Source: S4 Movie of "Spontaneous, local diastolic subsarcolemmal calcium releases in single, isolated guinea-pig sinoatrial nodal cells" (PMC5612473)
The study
The authors image calcium in single, spontaneously beating pacemaker cells isolated from the sinoatrial node of guinea-pigs, with rabbit cells for comparison, to examine calcium signals during and between beats and how they relate to beating rate, with and without β-adrenergic stimulation.

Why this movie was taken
Most of the study uses confocal line scans, which sample only a narrow strip of a cell; these 2D camera recordings cover the whole cell area. This is the second of three example guinea-pig cells, during superfusion with 1 µM isoproterenol (a β-adrenergic agonist) at 35 °C; a separate movie shows the same cell in control conditions. The cell is loaded with the calcium indicator Fluo-4 (greyscale, brighter when calcium rises). Single panel, 512 x 160 pixels, widefield fluorescence, x63 oil lens, acquired at 100 frames per second. The file has 501 frames but only about 251 distinct ones, so many are repeats; real duration is not stated. No clock, scale bar or labels.

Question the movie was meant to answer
Where and when does calcium change across the cell during isoproterenol exposure?

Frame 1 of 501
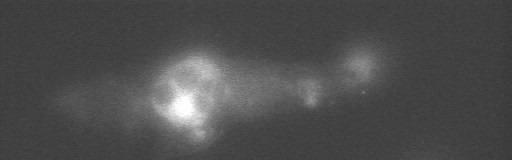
This is a single sinoatrial node pacemaker cell, a thin, tapered myocyte that beats without a nerve or neighbour to drive it. Between beats its membrane drifts toward threshold, carried by the funny current, calcium channels and, in many accounts, the inward current made when the sodium-calcium exchanger expels calcium leaked from the sarcoplasmic reticulum through ryanodine receptors. At threshold, L-type channels admit calcium, the reticulum releases more, and SERCA and the exchanger then clear it. Isoproterenol raises cAMP through β-receptors, which in other work speeds this drift, enlarges calcium entry and hastens reuptake. The recording asks whether calcium rises everywhere together with each beat, or whether local releases also appear between beats, and where.

The cell is probably between beats or late in recovery: Fluo-4 is faint along both tapering arms, although one frame cannot fix the phase. The rounded central body is much brighter, with an intense patch and darker pockets, and smaller bright spots lie along one arm. Thickness, dye trapped in organelles or the nuclear region could explain these as well as high calcium, since Fluo-4 is not ratiometric; only changes over time will separate them.

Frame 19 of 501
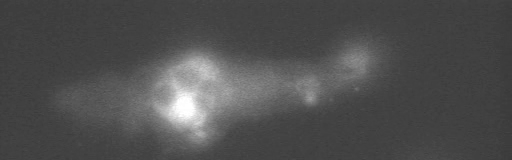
The cell releases calcium locally, then fires one beat, contracts and clears the calcium. Frame 1 was between beats. At frames 4 to 6 Fluo-4 rises first at the body's edge beside its small lobe and where the spot-free arm joins the body, while the spotted arm stays dim. That is probably ryanodine-receptor release late in diastole or at the very foot of the upstroke; only a few frames separate them. By frame 7 both arms and the body have brightened, the two arms reaching half their rise within about half a frame of each other. That fits an action potential opening L-type channels and triggering release throughout the cell rather than a wave from one site.

Calcium peaks at frames 8 to 9. Shortening lags: the arms are still long at frame 7 and drawn in furthest around frame 12, as expected if myofilaments respond after calcium binds troponin. By frame 19 most calcium has gone and the cell has largely re-extended, probably through SERCA and sodium-calcium exchange. A glow lingers where the spotted arm leaves the body.

The bright spots persist and move with the arm, so they are probably dye-rich structures, not sparks.

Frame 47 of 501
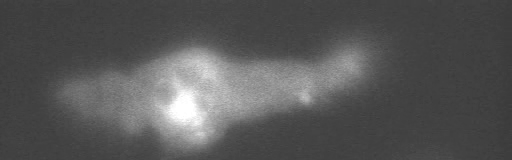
The cell relaxes, makes several local calcium releases in diastole, and fires a second beat. Both arms dim and re-extend by about frame 28. At frame 32 a small patch of Fluo-4 brightens midway along the spot-free arm, spreads toward its tip, reaches about half the local beat rise by frame 37 and fades by 39. The cell does not shorten with it, so this is calcium, most simply ryanodine receptors igniting neighbouring receptors as a short, self-limiting wave. A second release appears at frames 39 to 41 where the spot-free arm meets the body.

From 42 to 45 calcium rises in the spotted arm beside the broad mid-arm spot, and at 44 to 45 at the body's lobed edge. The arm's tip dims as its own release grows, so a small local contraction may be tilting it. These late releases merge into the upstroke at frame 46. In rabbit pacemaker cells such releases drive inward sodium-calcium exchange current (PMC3695077); voltage is not recorded here.

By frame 47 calcium is high throughout and contraction is under way. Onsets are about 39 file frames apart. Successive frames differ, so if each is one 10 ms exposure the interval is about 0.39 s.

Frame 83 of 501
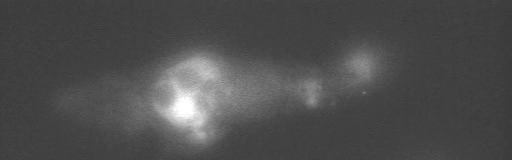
The cell finishes its second beat, then releases calcium locally throughout diastole. Calcium peaks at frame 48 and is falling when the arms are shortest at about 52, so contraction outlasts the calcium peak. The tip of the tapered arm brightens sharply as the arm folds, while calcium elsewhere falls, so cytoplasm bunching up and moving into focus is likelier than a late release. Most calcium is gone by 59, consistent with SERCA uptake and sodium-calcium exchange.

A faint release crosses the spotted arm near its mid-arm spot at 63 to 65. From 66 to 71 two larger ones appear together, at the body's lobed edge and at the shoulder where the spotted arm leaves the body; each reaches a third or more of the local beat rise, then fades without triggering a beat. The body does not move, so motion cannot explain them. The mid-arm point sharpens just afterwards, perhaps because the release shortens the shoulder slightly and tilts the arm.

Smaller releases follow in the spotted arm at 74 to 77 and along the lobed edge and shoulder from 77 to 83. At 83 the spot-free arm joins in, probably at the threshold of the next beat.

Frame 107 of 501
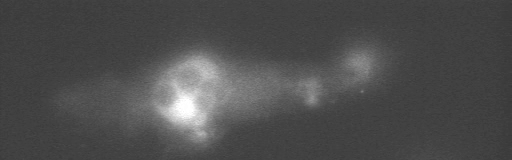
The cell fires its third beat and returns to diastole. After frame 83, calcium rises through both arms and the body, with no arm leading, and peaks at frames 86 to 87. The beat grows directly out of the local releases that were active at 83. Onset falls about 39 file frames after the last.

By frame 90 calcium is falling, yet both arms are at their shortest, repeating the lag between calcium and contraction. Most of the signal is lost by 95 and the arms are nearly full length by 99. A fast fall with a slower tail is consistent with brisk SERCA uptake followed by removal of the remainder, although the movie cannot separate uptake from sodium-calcium exchange.

The reticulum is releasing locally again before that tail has ended. At frames 99 to 100 the body's lobed edge brightens, and at 104 to 106 small spots of calcium appear and vanish where each arm joins the body. They are weak, up to about a quarter of the local beat rise. In rabbit pacemaker cells early releases on the falling transient are also smaller and briefer than late ones (PMC3695077).

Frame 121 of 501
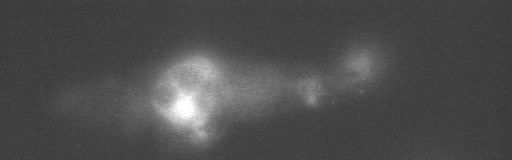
The cell stays in diastole, its calcium low and its length steady. Fluo-4 dims slightly further along both arms to about frame 114 as the last of the third beat's calcium is extruded or taken back up, then levels off. The arm tips and spots hold their positions, so the myofilaments are relaxed.

This is the quietest stretch so far: from 108 to 120 no local calcium rise stands out in either arm or around the body. The contrast with the previous pause, when the body's lobed edge and the shoulder released strongly, suggests that release sites fire with beat-to-beat variability rather than as a fixed program, perhaps because ryanodine-receptor opening is stochastic or reticulum loading differs.

At frame 121 a small patch of calcium appears in the spotted arm just beyond its shoulder. If the rhythm holds, the upstroke is due within a few file frames, so the membrane should be late in its drift toward threshold. A release then is well placed to add sodium-calcium exchange current, although the movie cannot show whether it does.

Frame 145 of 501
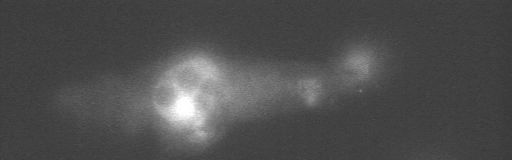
A local release leads into the fourth beat. The patch that began in the spotted arm at frame 121 spreads along that arm from 122 to 124 and reaches about half the local beat rise while the spot-free arm is still dim. From 123 the tip of the same arm dims and a small bright point sharpens at the mid-arm spot, probably because this calcium makes the arm contract slightly and shift in focus; the point itself is therefore not the release. At 125 calcium rises in both arms within about half a frame, so an action potential has taken over. The interval is about 41 file frames.

Calcium peaks at 127 to 128. The arms are shortest around 130, when the tapered one is bent and its tip bright, again fitting myofilament contraction after release. By 133 calcium is falling and the arm is starting to re-extend; by 137 both have largely recovered.

Release resumes in early diastole. A patch brightens in the spot-free arm at 143, and from 143 to 145 calcium builds at the body's lobed edge to nearly a third of the local beat rise.

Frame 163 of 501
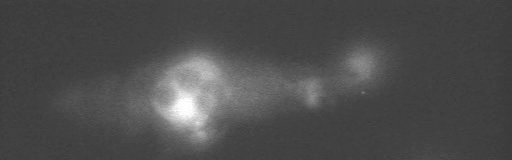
The cell spends this interval in diastole. The release at the body's lobed edge spreads along that edge toward the spotted arm and fades by about frame 149, and the remaining calcium in both arms falls to its resting level by the mid-150s. The mid-arm spot drifts very slightly outward, so a small residue of shortening is still being released after most calcium has gone.

From 150 to 160 the cytoplasm is quiet. Then, at 161 to 163, a small patch of Fluo-4 brightens in the spot-free arm close to the body and grows from frame to frame, while the arm keeps its length. A late-diastolic ryanodine-receptor release fits best. It appears at a different site from the release that preceded the fourth beat, which was in the other arm, so no single place always fires first.

By frame 163 the fifth beat is due almost immediately on the rhythm of about 40 frames. Voltage is not recorded, so this release could be helping the membrane to threshold or could simply accompany it.

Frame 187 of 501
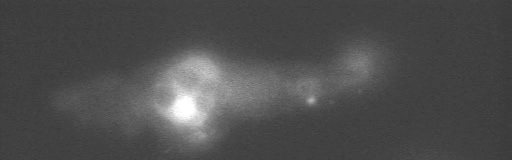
Local release passes into the fifth beat. From frame 164 to 166 the patch in the spot-free arm grows, and others appear further out in that arm and in the spotted arm. At 166.8 both arms reach half their rise together, so an action potential now recruits the whole cell; the arms have scarcely shortened by 167. Calcium peaks at 169 to 170 and is already falling at 171, while the arms are shortest near 172. By 179 most of both recoveries is complete. The interval was 41 to 42 file frames, among the longer so far, and followed a largely quiet diastole.

The lower end of the mid-arm spot sharpens into a point by 171, rides with the arm and is still there at 187, when cytosolic calcium is low. A spark would fade sooner. The distal spot blurs meanwhile, so the arm has probably settled at a different focal depth, bringing a dye-filled organelle into view.

From 180 to 183 the body's lobed edge is bright and then fades. This resembles the earlier releases there, but the body's focus changed with this beat, so it is less certain.

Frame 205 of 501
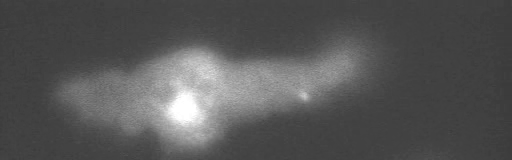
The cell makes its largest local release so far and then fires its sixth beat. A small release crosses the spotted arm at frames 189 to 192. At 194 calcium jumps at the shoulder where that arm leaves the body, reaches about half the local beat rise by 195 to 196, and then spreads along the body's lobed edge through 201, while the arms stay long and the body does not move. By 202 to 203 a patch in the spot-free arm joins. Release spreading between neighbouring ryanodine-receptor clusters would explain this slow creep.

The whole-cell upstroke is different: both arms reach half their rise at about 203.7, and by 205 calcium is high to both tips. So an action potential, not the creeping release, carries the signal across the cell. The interval is about 37 file frames, shorter than the previous two, but one beat cannot show that the large release hastened it.

The mid-arm point brightens as the shoulder release spreads. It was already visible and did not fade, so a dye-filled structure carried into focus, perhaps by a slight local contraction, remains likelier than a spark.

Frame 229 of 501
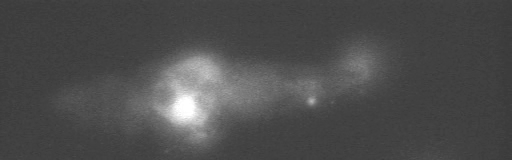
The cell completes its sixth beat and releases calcium locally again in early diastole. Calcium peaks at frame 206 and is falling by 209 as the myofilaments hold both arms at their shortest, the tapered one folded toward the body. By 213 Fluo-4 has dropped sharply and the arm is re-extending, and both recoveries are nearly complete by 217, again consistent with reuptake and extrusion. Half the transient is lost in about six frames, roughly 60 ms if each file frame is one 10 ms exposure.

From 220 to 225 the shoulder of the spotted arm brightens again, by about a third of the local beat rise, and then fades without the cell firing. The same site released some 26 frames earlier, so its reticulum has reloaded and its ryanodine receptors have recovered within one beat cycle. A faint glow remains where the body meets the shoulder to 229.

The mid-arm point blurs at 209, when shortening is greatest, and sharpens at 213 as the arm relaxes. A release site should not fade while calcium is high and reappear as it falls, so this supports a dye-filled structure carried through focus.

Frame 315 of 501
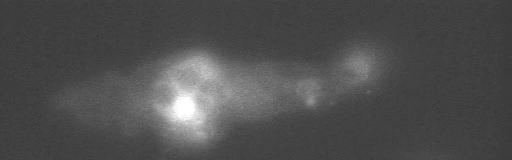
The cell fires two beats, near frames 241 and 277, and starts a third at 315, with local release filling each pause. Before the first, calcium rises in the spotted arm at 235 to 240 and at two sites in the spot-free arm at 238 to 240. After it, the body's lobed edge releases at 257 to 262 and the spotted arm's shoulder at 263 to 271. From 272 a patch in the spot-free arm near the body grows until it merges with the upstroke at 277. Calcium then peaks near 280 and the arms are shortest around 282.

The next pause shows the process clearly. From 297 to 307 a release travels along the spot-free arm toward the body, to about a third of the local beat rise. At 304 the shoulder fires to about half the beat rise, then the calcium creeps along the lobed edge to 314. Neither involves shortening, so ryanodine-receptor release spreading between clusters fits best.

At 315 calcium is rising everywhere, brightest at that edge, so the action potential seems to take over while local release is still active. The intervals are 36 to 38 file frames.

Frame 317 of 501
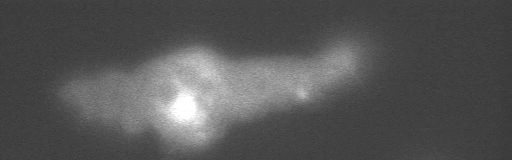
The cell completes its upstroke, with calcium reaching high levels throughout before much shortening develops. At frame 316 Fluo-4 has risen sharply from the body to both arm tips, while the mid-arm point has barely moved. By 317 calcium is slightly higher and the myofilaments are pulling that point and the tip behind it toward the body. Neither arm visibly leads: they reach half their rise together. That favours an action potential recruiting L-type channels and ryanodine receptors along the whole membrane over a wave spreading from one site.

The contrast with the preceding pause is instructive. The release that began at the spotted arm's shoulder took about ten frames to creep along the body's lobed edge, whereas this rise fills both arms in two or three. The local release was still active when the global rise began, so it merged into this beat, but the movie cannot show whether it brought the membrane to threshold.

The broad mid-arm spot nearly disappears into the brightening cytosol, as expected if its signal changes little with the beat, although movement out of focus may contribute.

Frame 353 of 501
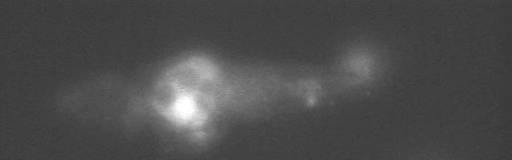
The cell clears its calcium transient, relaxes and releases locally at several sites. Calcium peaks at frame 318 while the arms reach their shortest near 320, and at 323 the spotted arm is still bent, so force again outlasts the calcium peak. By 329 most of the Fluo-4 rise is gone.

At 332 the body's lobed edge brightens, and at 335 the spotted arm's shoulder fires to about 40 percent of the local beat rise. The calcium then passes along the lobed edge and is gone by about 344. Both sites have released in earlier pauses, so they probably hold dense or readily reloaded ryanodine-receptor clusters. These releases come early, and no beat follows them at once. The shoulder fires again, more weakly and for only two or three frames, at 349 to 351; incomplete store refilling or receptor recovery could keep this second release small.

At 353 a new faint patch appears well out along the spot-free arm, away from the body. The cell has not fired although the last upstroke was 38 frames earlier, so this pause is longer than the three before it.

The mid-arm point persists throughout, as expected of trapped dye.

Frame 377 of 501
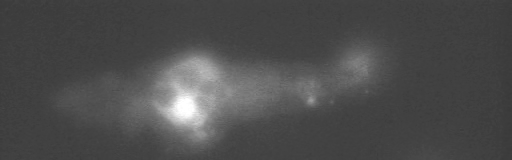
Late local release passes into another beat, and the cell relaxes. At frames 354 and 355 the patch in the spot-free arm grows to about a third of the local beat rise and a second patch appears nearer the body. At 356 both arms reach half their rise together, so an action potential takes over. By 357 calcium is high to both tips while the arms have barely shortened; it peaks at 358 to 359. The myofilaments have drawn both tips in furthest by about 362 and bent the spotted arm. Calcium is well down by 365, and both recoveries are nearly complete by 369. The interval is about 41 file frames: the shoulder had released strongly but early in this pause, leaving only weak release late.

Early diastole already shows small releases. The body's lobed edge brightens slightly at 371, and two patches appear in the spot-free arm between 374 and 376, against the falling tail of the transient.

The mid-arm point stays sharp at 361 despite strong shortening, so its blurring at 209 was not a fixed effect of contraction. Its persistence through every phase still favours a dye-filled structure.

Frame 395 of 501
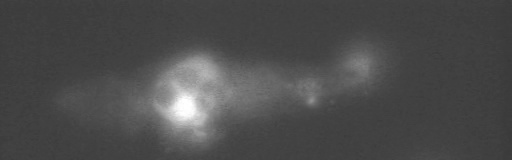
The cell spends this interval in diastole, with two clear local releases. From frame 379 to 384 calcium rises at the spotted arm's shoulder to about 40 percent of the local beat rise and then falls, with no beat following it at once. The arm stays long and the body still, so ryanodine-receptor release explains it better than movement. This shoulder has now fired in most pauses, usually some 17 to 27 file frames after the preceding upstroke, which suggests a site that reloads or recovers on a similar schedule each cycle.

From 386 to 391 the cytoplasm is quiet and both arms are near their resting level. At 392 a small release begins at the body's lobed edge, beside the lobe. It flickers, then becomes intense by 395, while both arms remain dim. The upstroke is due about now, so this late release is well placed to aid the final drift to threshold through sodium-calcium exchange; without voltage that remains a guess.

The mid-arm point and both tips scarcely move, so almost all shortening had already been released by 377.

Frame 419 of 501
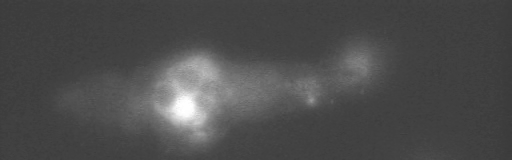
Local release at the body's lobed edge passes into another beat, and the cell is back in diastole by frame 419. At 396 and 397 the edge brightens further and calcium spreads into the near part of the spot-free arm, while the spotted arm stays dim. At about 397.7 both arms reach half their rise together, marking the action potential. By 399 calcium is high to both tips, with the mid-arm point only slightly moved; calcium peaks at 400 and the arms are shortest around 403, so force again lags. At 407 Fluo-4 has fallen steeply, and recovery is nearly complete by 411. The interval is 41 to 42 file frames.

The same lobed edge releases again at 412 to 418, to about 40 percent of the local beat rise, during the tail of the transient. Smaller patches appear in the spot-free arm, and what remains there fades through 419.

A second tiny point sharpens beside the spotted arm's distal edge at 403. It moves inward and back with the mid-arm point and remains faintly visible at 419, so it is probably a dye-filled structure or attached particle passing through focus, not a spark.

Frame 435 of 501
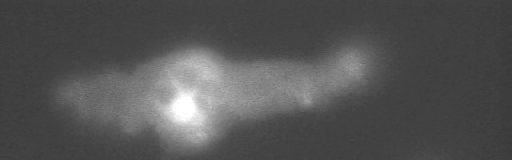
A large local release builds through late diastole and the cell then fires. At frame 424 calcium jumps at the spotted arm's shoulder, reaching about 40 percent of the local beat rise by 426. Instead of dying out it spreads from 430 to 433 along both the spotted arm and the body's lobed edge, while the spot-free arm stays dim. At about 434 both arms reach half their rise together, and by 435 calcium is high to both tips. So creeping release, probably ryanodine-receptor clusters recruiting their neighbours, is followed by action-potential-triggered release everywhere. The interval is about 36 to 37 file frames.

From 430 the mid-arm point sharpens while the broad spot beside it and the distal spot blur. These changes begin as the shoulder release spreads into the arm, so a weak local contraction has probably tilted it in depth; the point itself need not be a release site.

The body's darker pockets brighten and lose contrast at 435 as calcium rises in the cytoplasm around, above or within them; widefield light cannot tell which.

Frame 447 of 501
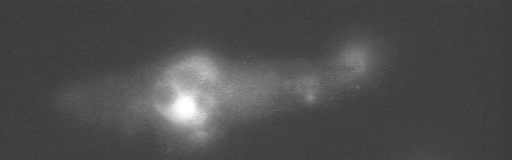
The cell completes this beat: its myofilaments reach full shortening, calcium is cleared, and both arms relax. Calcium is still high throughout at frame 437 as the arms draw in and the spotted one bends. Between 439 and 441 Fluo-4 falls, most clearly in the spot-free arm, while both arms stay almost fully shortened, so force again outlasts the calcium peak. Re-extension comes mainly between 441 and 445, and by 447 both recoveries are nearly complete, consistent with reuptake and extrusion.

The distal spot brightens most at 439, as calcium elsewhere is falling. Its outline sharpens and a tiny point appears beyond it, while the mid-arm point blurs; all this reverses on relaxation. A late release at the tip could brighten the spot but would not explain these linked focus changes, so bending probably carries dye-filled structures through the focal plane. This supports the same reading of the tip at frame 53. No separate local release is evident by 447.

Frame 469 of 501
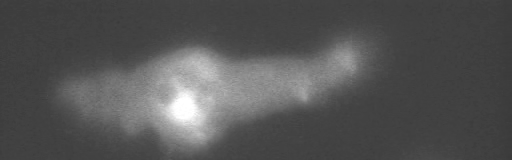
The cell passes through diastole, releases calcium strongly at one site, and fires another beat. Fluo-4 dims in both arms to about frame 455 as the last calcium is cleared; only faint patches appear in the spotted arm, and 455 to 459 is quiet. At 460 the shoulder of the spotted arm fires, reaching about 45 percent of the local beat rise by 462. By 466 to 467 the calcium has spread out along that arm and around the body's lobed edge, while the spot-free arm is still dim. The whole-cell upstroke follows: both arms reach half their rise at about 467.5, and by 469 calcium is high to both tips with shortening just begun.

The interval is only about 33 file frames, the shortest so far. A large release shortly before an early beat is what a calcium contribution to the diastolic drift would predict, but one cycle cannot prove cause.

From 463 the mid-arm point becomes small and intense as the distal spot blurs. This begins a few frames after the shoulder release, so local contraction tilting the arm is a likely link, and the point is probably a dye-filled structure rather than a spark.

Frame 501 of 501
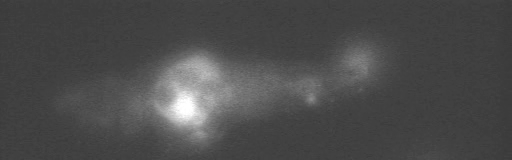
The cell completes its last recorded beat and ends the movie late in diastole, releasing calcium locally again. Calcium peaks at frame 470 and the arms are shortest near 473; at 474 calcium is falling while the spotted arm is still bent. By 480 most calcium and shortening have gone. The distal spot flares around 472 to 474 with a tiny point beyond it while the mid-arm point blurs, and all reverses on relaxation, favouring dye-filled structures carried through focus.

At 480 to 481 the body's lobed edge brightens, and at 485 the spotted arm's shoulder fires, reaching nearly half the local beat rise by 487 and fading by 491. The mid-arm point sharpens briefly and the tip dims with it. Then the cell is quiet until frames 500 and 501, when a patch appears in the spot-free arm. No upstroke has begun some 33 frames after the last, so the short preceding interval was not repeated.

Across the movie, action potentials raise calcium throughout the cell, and between them ryanodine-receptor release probably produces the local rises seen in every pause, most often at the shoulder and lobed edge, less often along the arms.

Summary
This single sinoatrial pacemaker cell beats unaided: an action potential presumably opens L-type channels, ryanodine receptors amplify the calcium signal, and SERCA and sodium-calcium exchange clear it. It fires 13 beats, with whole-cell calcium peaks near frames 9, 48, 87, 128, 170, 206, 244, 280, 318, 359, 400, 437 and 470. Intervals average 38.4 file frames (33 to 42). No two successive frames are identical; if each is one 10 ms exposure, the cell beats about 156 times a minute. In the control movie of the second example cell the mean interval is about 53 frames, so beating is faster in isoproterenol if both files play alike.

Both arms reach half their calcium rise within about half a frame of each other, and shortening is greatest 2 to 5 frames after the calcium peak. Three-quarters of the transient is lost in 6 to 8 frames, against 9 to 13 in control, consistent with quicker clearance. Bright spots that persist through every phase are probably dye-filled structures.

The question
Calcium changes in two ways. With each beat it rises across the body and both arms together, fitting action-potential-triggered release.

Between beats it also rises locally, in every pause. These releases cover part of an arm or the body's edge, usually last about 3 to 10 frames, and reach a fifth to a half of the local beat rise, with no shortening or body movement that could mimic them. The commonest sites are the shoulder where the spotted arm leaves the body (66–71, 194–202, 220–225, 263–271, 304–311, 335–340, 379–384, 424–433, 460–467, 485–490) and the body's lobed edge. Others arise along the arms, and some travel: toward the tip at 32–38, toward the body at 297–307. Some die out in mid-diastole; others merge into the next upstroke (42–45, 121–124, 272–277, 395–397, 430–433). Similar releases appear in the control movie, so isoproterenol is not required for them. They probably come from ryanodine receptors, as described in guinea-pig and rabbit pacemaker cells (PMC5500000, PMC3695077), but no blocker was used here.

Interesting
1. A large release at the shoulder shortly before a beat is followed by a smaller beat rise there: over 12 beats the rank correlation is −0.94, and −0.75 after removing the slow decline. Distant parts show no such link to release at their own site, except weakly nearest the body. Local store depletion or ryanodine-receptor refractoriness would explain it; tilting of the arm could contribute. Confidence is moderate. Test: motion-corrected ratiometric calcium with a contraction blocker.

2. Shorter intervals end with more local release in the last 10 or so frames before the upstroke (rank correlation about −0.8). But counting release over a fixed time after the previous beat removes the link (about −0.2). A release timed from the last beat falls nearer an early upstroke by geometry alone, so this movie does not show that release sets the rate. In rabbit cells, mean release timing does predict cycle length (PMC3695077). Test: longer recordings with voltage, with and without ryanodine.

3. The spotted arm seems to tilt when it releases calcium: its tip blurs and the mid-arm point sharpens a few frames after several late releases (194–203, 424–433, 460–467). Weak local contraction would do this. It may also help explain why a fixed line near the tip alternates between bright and dim in the first beats, since later swings carry the arm across that line; whole-cell calcium does not alternate. Confidence is moderate. Test: repeat with a contraction blocker.

4. The body's bright patch seems almost constant partly because its centre is at the camera or display limit, so its calcium cannot be read. The darker pockets do brighten with each beat. Test: lower exposure and confocal stacks.

